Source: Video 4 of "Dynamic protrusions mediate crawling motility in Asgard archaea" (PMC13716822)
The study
The authors set up oxygen-free live-cell microscopy to film cultivated Asgard archaea, considered the closest known prokaryotic relatives of eukaryotes. Earlier work described these cells as a central cell body from which thin protrusions extend.

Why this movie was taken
Adherent cells in one culture do not all look alike, and still images cannot say whether these are separate cell types. Candidatus Lokiarchaeum ossiferum from an enrichment culture was left to settle on glass in a sealed anoxic flow chamber. No inhibitor or stain is mentioned for this movie. The figure panels it matches are phase contrast. Eight panels (two rows of four) show separate examples, recorded at 2–5 s per frame. Each has its own clock (min:s) from 00:00; in the last frame these read about 10 min in five panels and 15 min in three, so read each clock separately. Scale bars 5 µm, drawn at different lengths. The culture also contains bacteria; the panels do not label individual objects.

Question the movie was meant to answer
What happens, if anything, to the overall form of individual adherent cells, both cell body and protrusions, over 10 to 15 minutes?

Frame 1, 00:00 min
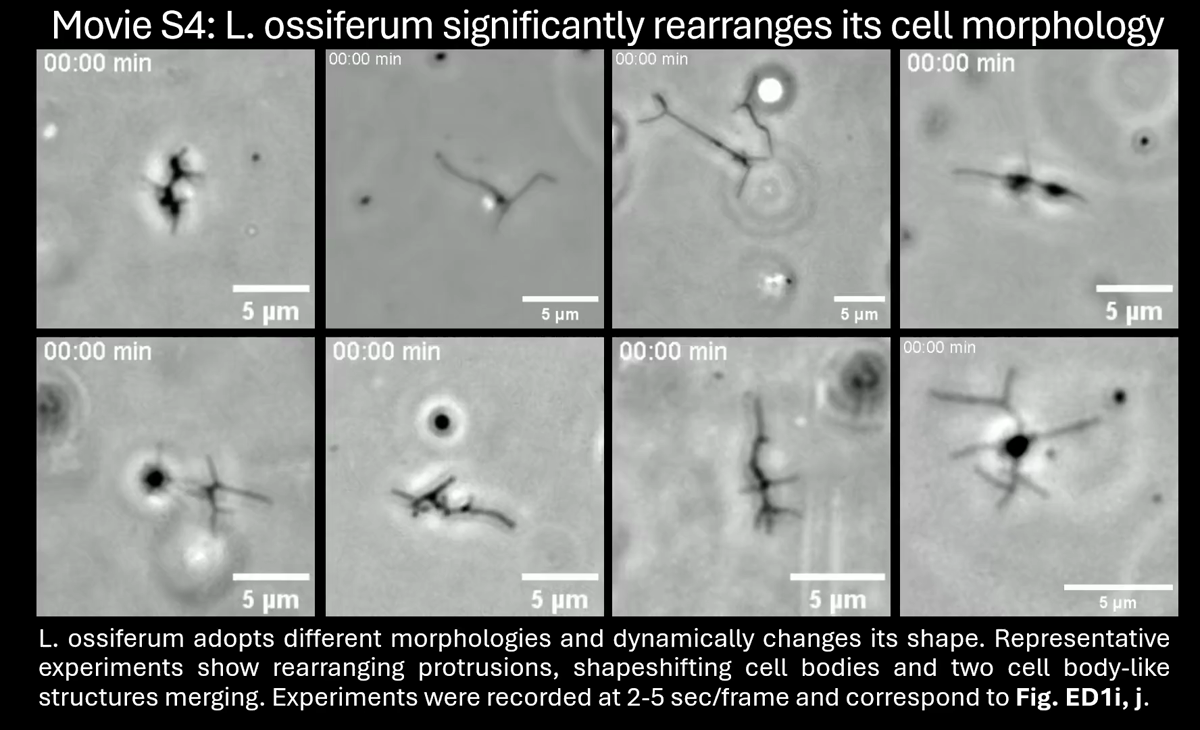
*L. ossiferum* is built as a small cell body, which should hold most of the cytoplasm and the genome, with thin, often branched protrusions drawn out of it. Cryo-electron tomography in earlier work found filaments of an actin homologue, lokiactin, in both body and protrusions, and its genome encodes actin-regulator homologues such as profilins and gelsolin-like proteins. Such a cytoskeleton, under an envelope that is probably flexible, could hold these shapes or remodel them; phase contrast shows mass and outline, not filaments.

At the start, the adherent cells already differ widely. One, in the last panel, fits the classic plan: a single dense body with several radiating arms, some forked. Another carries two dense swellings along one thin axis, which could be one cell with divided cytoplasm, two touching cells or a division stage. The first cell is compact and lobed, while others are mostly slender branches with only a slight thickening at the junction, so little volume is gathered in a body. Separate round objects nearby could be bacteria or other cells.

A single time point cannot tell fixed cell types from passing states. Following each cell tests whether arms move, grow or retract, and whether bodies change form, while the cell stays attached.

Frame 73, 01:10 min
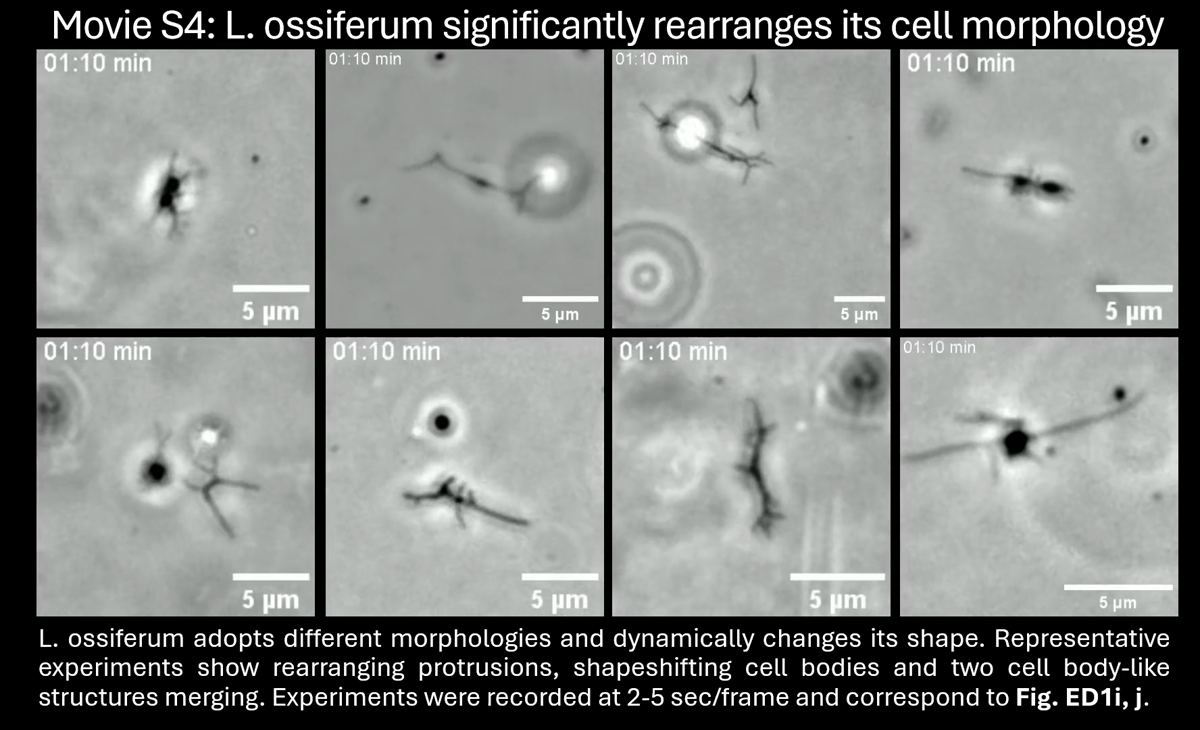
Over just 70 s, these cells redraw their branching pattern while staying in place, so many of the opening differences are passing states. In the last panel, the dense body holds its position while its arms behave independently. The arm pointing toward the small round object lengthens early, the crossed lower arms shrink to one short, faint arm, the forked arm then draws in toward the body, and the opposite arm lengthens late. The radial star becomes nearly bipolar. Flow or drift could bend or swing arms, but would not easily lengthen two opposed arms while others shorten. That favours active extension and retraction, perhaps driven by lokiactin turnover and reuse of membrane, although some arms could have left focus.

Bodies change too. The first cell's two lobes, still divided by a narrow waist at 01:00, close into one compact mass with short spikes by 01:10, probably because divided cytoplasm pools. The neighbour of the round object goes from a cross to a Y, and side branches shift along other cells' axes. The paired swellings draw closer, from about 2.4 to 2.0 µm between centres, but stay distinct, so their relationship is still unresolved.

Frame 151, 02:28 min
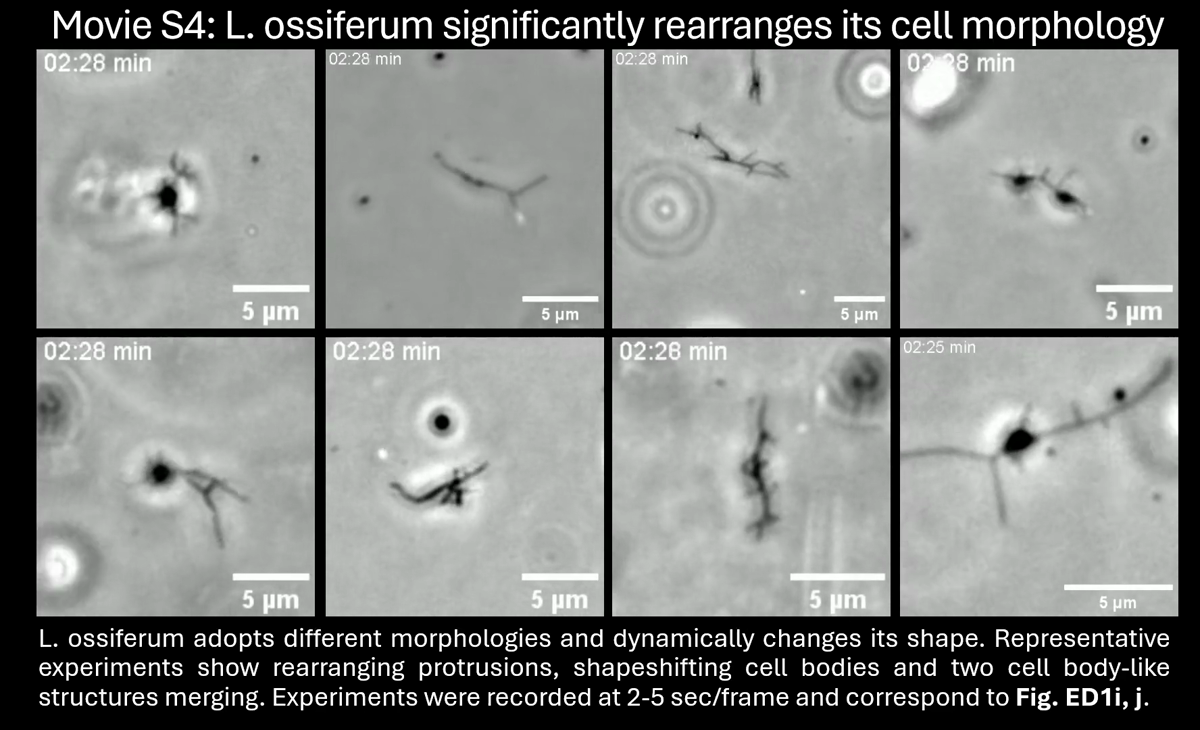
The cells keep remodelling, and dense bodies now change their relationship to one another as well as their arms. The paired swellings sit about 2 µm apart, centre to centre, until about 01:36, then step to about 3.4 µm by 01:50 and stay separated, joined by a thin, branched strand while the long outer arm shortens. The dense masses are therefore not fixed in place. Cytoplasm held in two lobes of one cell could be pulled apart this way, but so could two cells linked by protrusions, and separation alone does not show division.

In the last panel, the one short lower arm keeps lengthening, from about 1.4 µm at 01:10 to 2.2 µm at 01:40 and about 3 µm by 02:25, while its base moves from the body onto the left arm. This steady gain, over 1 µm per minute, fits local, probably lokiactin-based, assembly better than a branch swinging into focus. The opposite arm extends further, the upper side arm shrinks to a spike, and the body becomes tapered. Elsewhere, the long arm of the cell below the isolated round object shortens, and its branches fold into a compact cluster.

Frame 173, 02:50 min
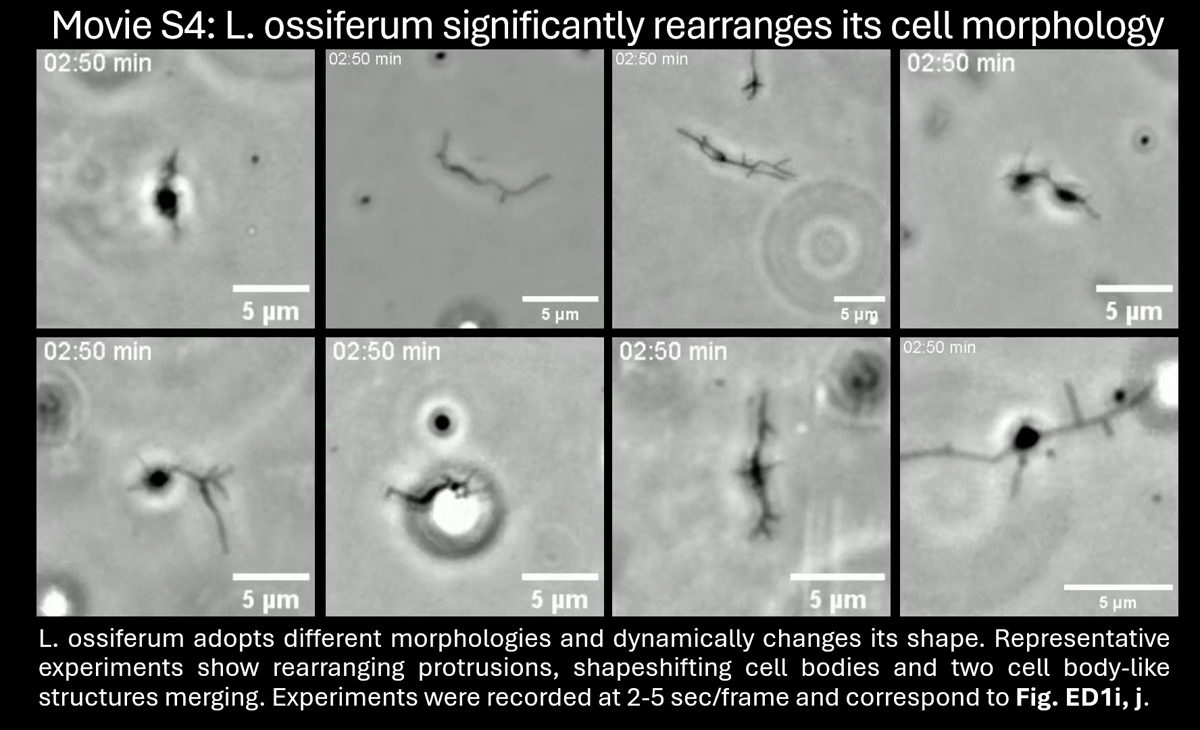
The cells continue to swap branches, and the last panel shows how local this is. Along the arm leading toward the small dense object, a stub less than 1 µm long becomes a roughly 2 µm side branch, with a second branch standing out on the opposite side by 02:35. Two lower branches behave differently: the one on the left arm stays about 3 µm long until 02:40 and is gone by 02:45, while a separate thin arm directly under the body, already faint at 02:35, becomes distinct. The tapered body rounds up. Growth and loss within one cell point to control at each branch, probably through local filament assembly and disassembly, although a loss within 5 s could include tilting out of focus.

Bodies change as well. The cell beside the large blurred object thickens at mid-axis into a spiky lump, so slender cells can begin to gather a body. The first cell loses its lateral spikes and becomes spindle-like. The paired swellings stay linked and do not merge; the outer one swings down and back on its bent strand, which need not be active motion. The slender forked cell reduces one tine to a spur.

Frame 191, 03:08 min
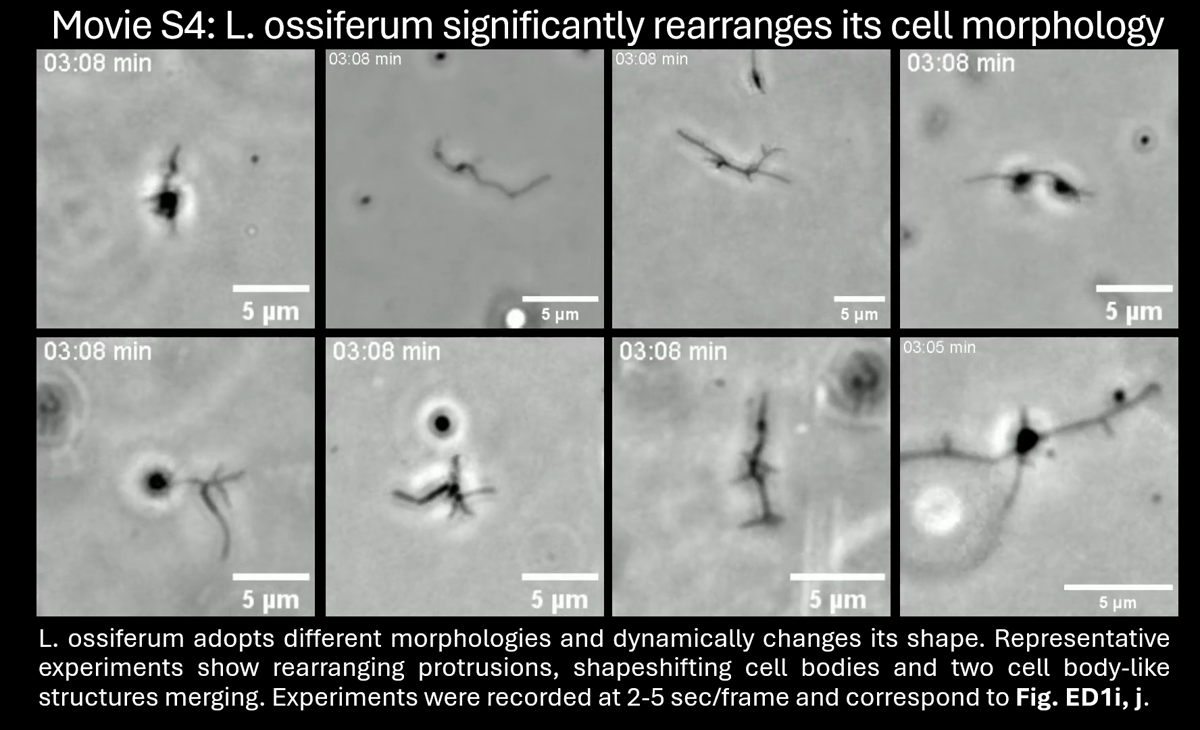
The cells redeploy their branches again, most clearly in the one below the isolated round object. Its compact cluster first puts out a side arm by 02:58, then raises an upright arm toward the round object, about 2 µm long by 03:06, so the earlier folding was reversible. The fast-drifting bright object had already moved off, making passive dragging a poor explanation. Local filament assembly probably extends these arms, although unfolding could contribute.

Bodies remodel too. The body beside the large forked arm loses its spikes and becomes nearly round; its link to that arm fades but is visible again at 03:08, so detachment is not shown. The first cell changes from a spindle to a blocky mass with short spikes. The paired swellings remain separate; the roughly 4 µm arm beside one appears so abruptly by 03:08 that swinging into focus is likelier than growth. In the last panel, by 03:05, the long side branch has gone and a spike tops the body again.

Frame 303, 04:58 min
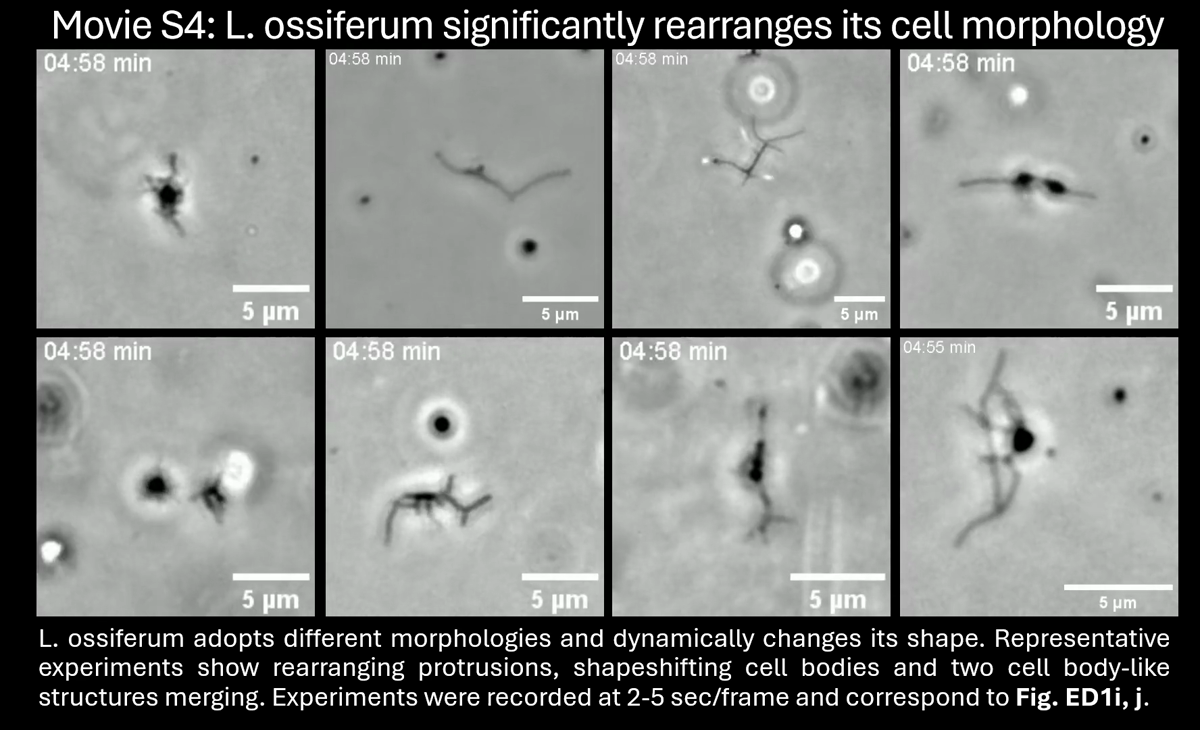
The cells now rebuild whole architectures, moving mass between slender branches and dense bodies. In the cell beside the large blurred object, the earlier mid-axis lump has spread out again by 03:15 and short spikes line a thin axis until about 04:20. By 04:40 dense beads stand along it, and by 04:58 they are larger and crowded into one knotted mass with fewer spikes. Cytoplasm probably gathers from the branches, so a body need not be a permanent compartment, although tilting could exaggerate the thickening.

In the last panel, the arm passing the small dense object shortens by 03:55 and is gone by 04:05. That object stays put, so it was not carried along. Arms opposite then fold into loops and become a roughly 9 µm lattice beside the steady body. Folding this fast suggests bending as well as filament turnover; crossing arms need not have fused.

The large forked arm contracts into a cluster before a bright object drifts beside it, and its link to the body is no longer visible. The paired swellings close to about 1.7 µm between centres near 03:40, almost touching, then ease back in line at about 2.1 µm, still unmerged.

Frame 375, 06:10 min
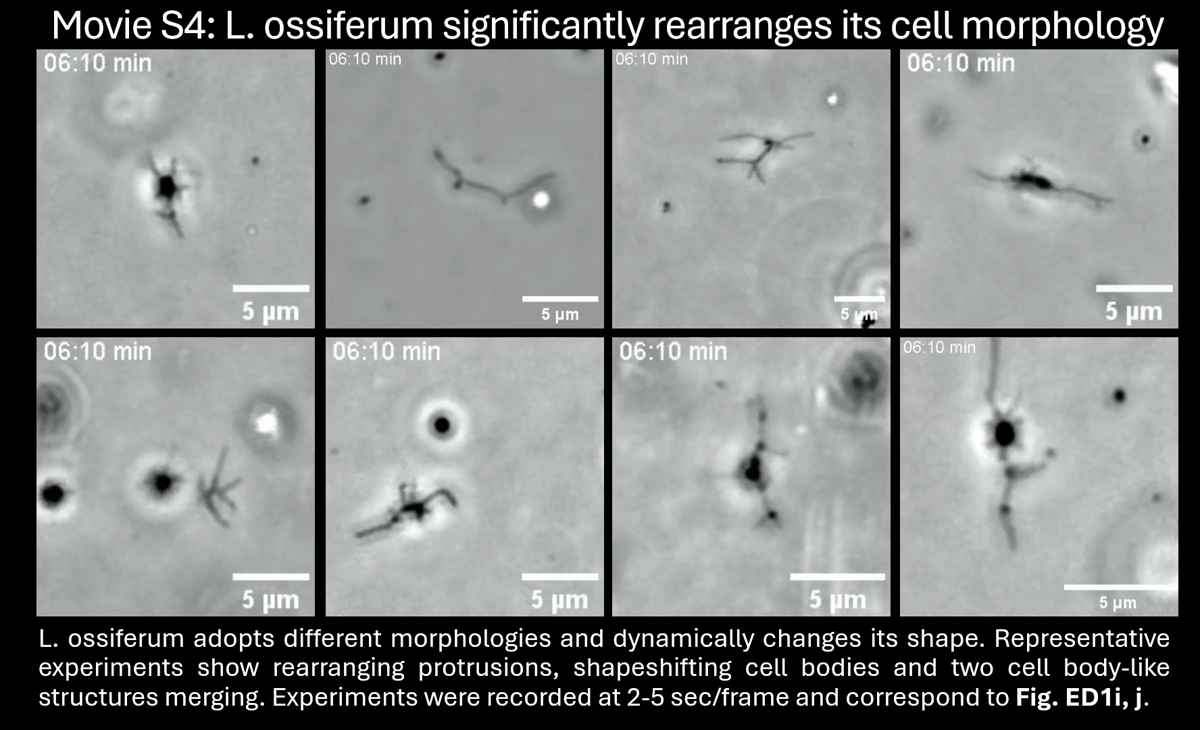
The paired swellings now crowd into one dense mass, the largest change in cell body form so far. They are still distinct at 05:10, crowd together by 05:22 and form one arched mass by 05:34. The outer arms shorten as the mass compacts until 05:58, then it lengthens and stands between two long arms by 06:10, with two dense cores about 1 µm apart still visible at times. Cytoplasm divided between two lobes of one cell could flow together this way, but two cells pressed together or overlapping would look alike in phase contrast.

In the last panel, the lattice opens into separate arms, as expected if its crossings were not fused. The body first moves about 1.1 µm away from the long upper arm by 05:35, then about 1.4 µm back toward it between 05:55 and 06:10. The small dense object stays put, so this is not stage drift; opposed arms may pull the body to and fro, though slackening could contribute.

The cell below the isolated round object gathers its thick axis into a compact body by about 05:45. The large forked arm fans out again, so its contraction was reversible. The formerly beaded cell keeps a lobed body.

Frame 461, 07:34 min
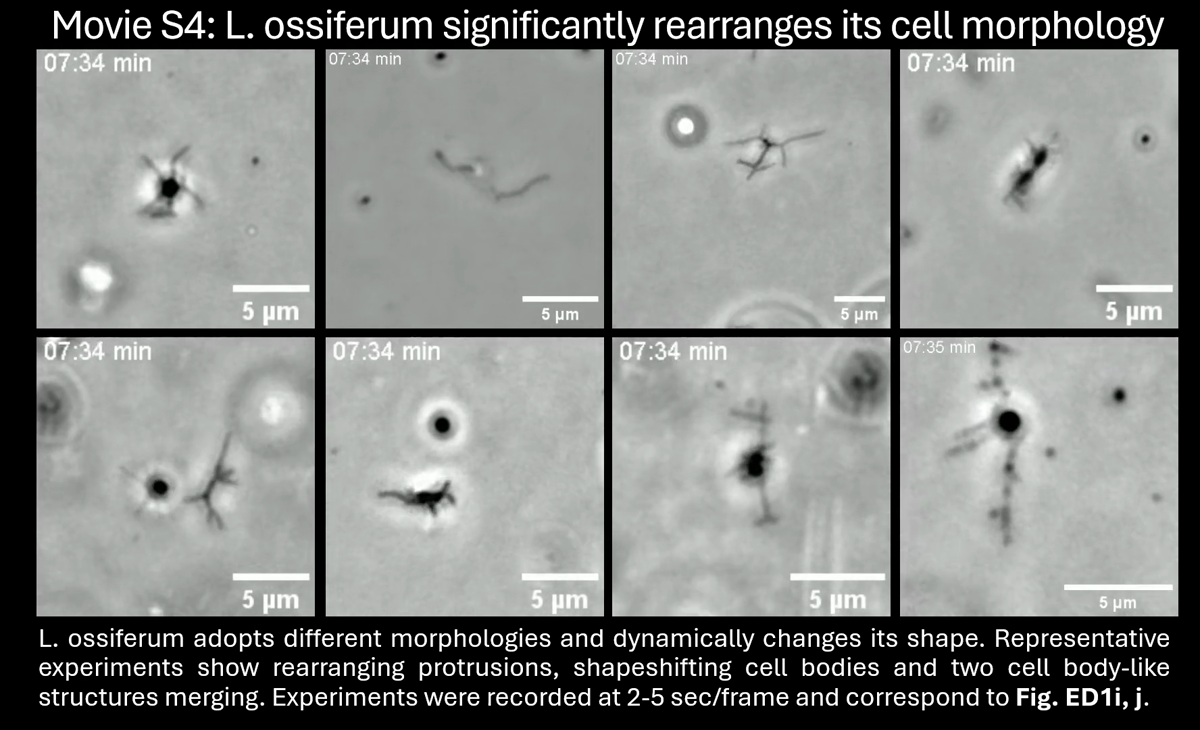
The cells show that even large changes in body form can be undone. The crowded swellings are clearly two lobes again by 06:24, about 2.3 µm between centres, and stand in line on a thin bridge at 07:06. They then crowd together, lose the long outer arms and swing into a short, spiky mass still showing two lumps. Mass moving between connected lobes of one cell fits this, but two linked cells remain possible.

In the last panel, the branch reaching a faint fixed spot beside the body disappears by 06:50, and another extends about 2.5 µm on the opposite side by 07:20. The body rounds up, while arms that were continuous at 07:05 become rows of beads by 07:35. This resembles pearling of membrane tubes, perhaps from lost filament support or raised tension; stress is possible, and fragmentation is not shown. Constricted protrusions with filaments running through them are common in frozen cells of this species (PMC9834061), so beading alone need not mean damage.

By contrast, the knotted cell's upper arm exchanges beads for crossbars, and its lower bead reopens into a fork, so beads can be passing states.

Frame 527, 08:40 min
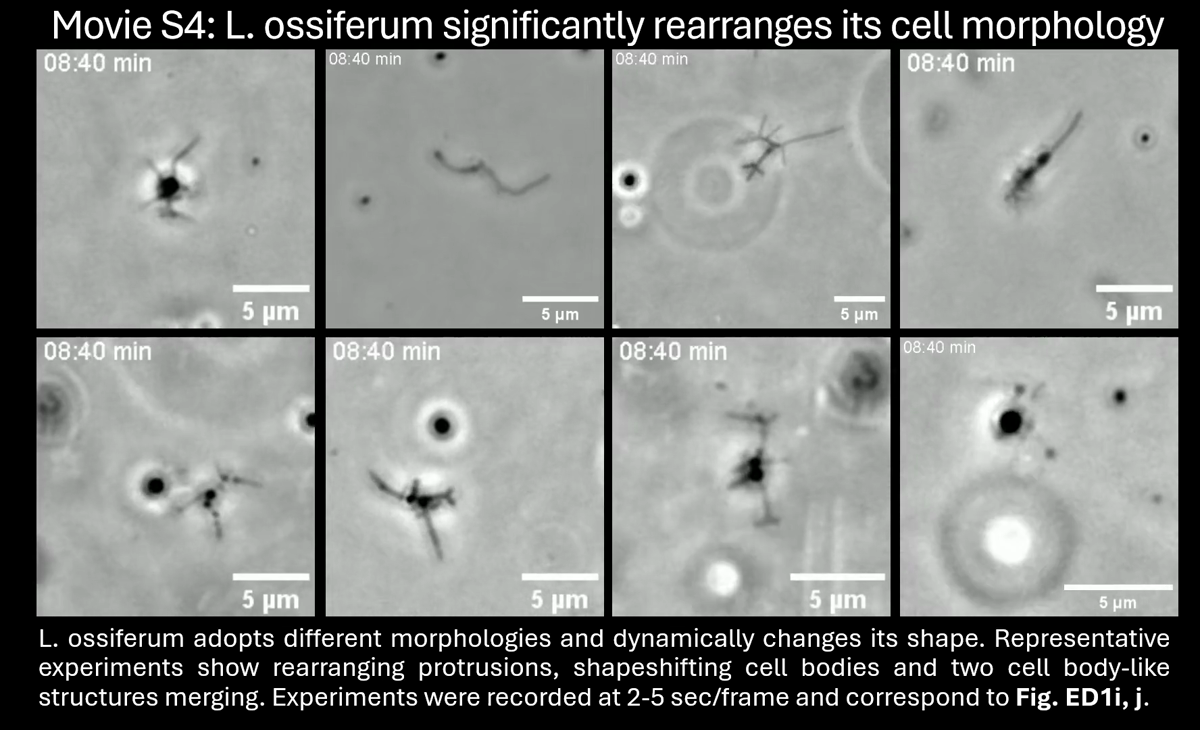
The long arms of the cell in the last panel leave the glass plane, so its almost bare look is mostly a matter of focus. The beaded upper arm shortens and shows a bright, blurred tip at 07:50, and bright arms curl around the body by 08:00 to 08:15. The lower arm, still over 5 µm long at 08:05, is out of sight at 08:10, a beaded chain at 08:15, missing again at 08:20 and a stub with a bright tip at 08:25 to 08:30. An arm that returns within seconds had tilted away; some shortening is still likely. The large bright object arrives later, so it did not cause this. The body stays round and in place, probably still anchored while its arms detach from the glass.

Meanwhile the paired swellings stretch into a spindle by 08:06 and keep a roughly 4 µm arm, with dense lumps again distinct along the axis by 08:40. The knotted cell's body resolves into two round lobes, showing that a double body can arise within one connected mass. The large forked arm gathers a dense node at its junction as its branches become beaded, and the cell below the isolated round object extends a new arm of about 3 µm. Loss of visible arms is therefore not culture-wide.

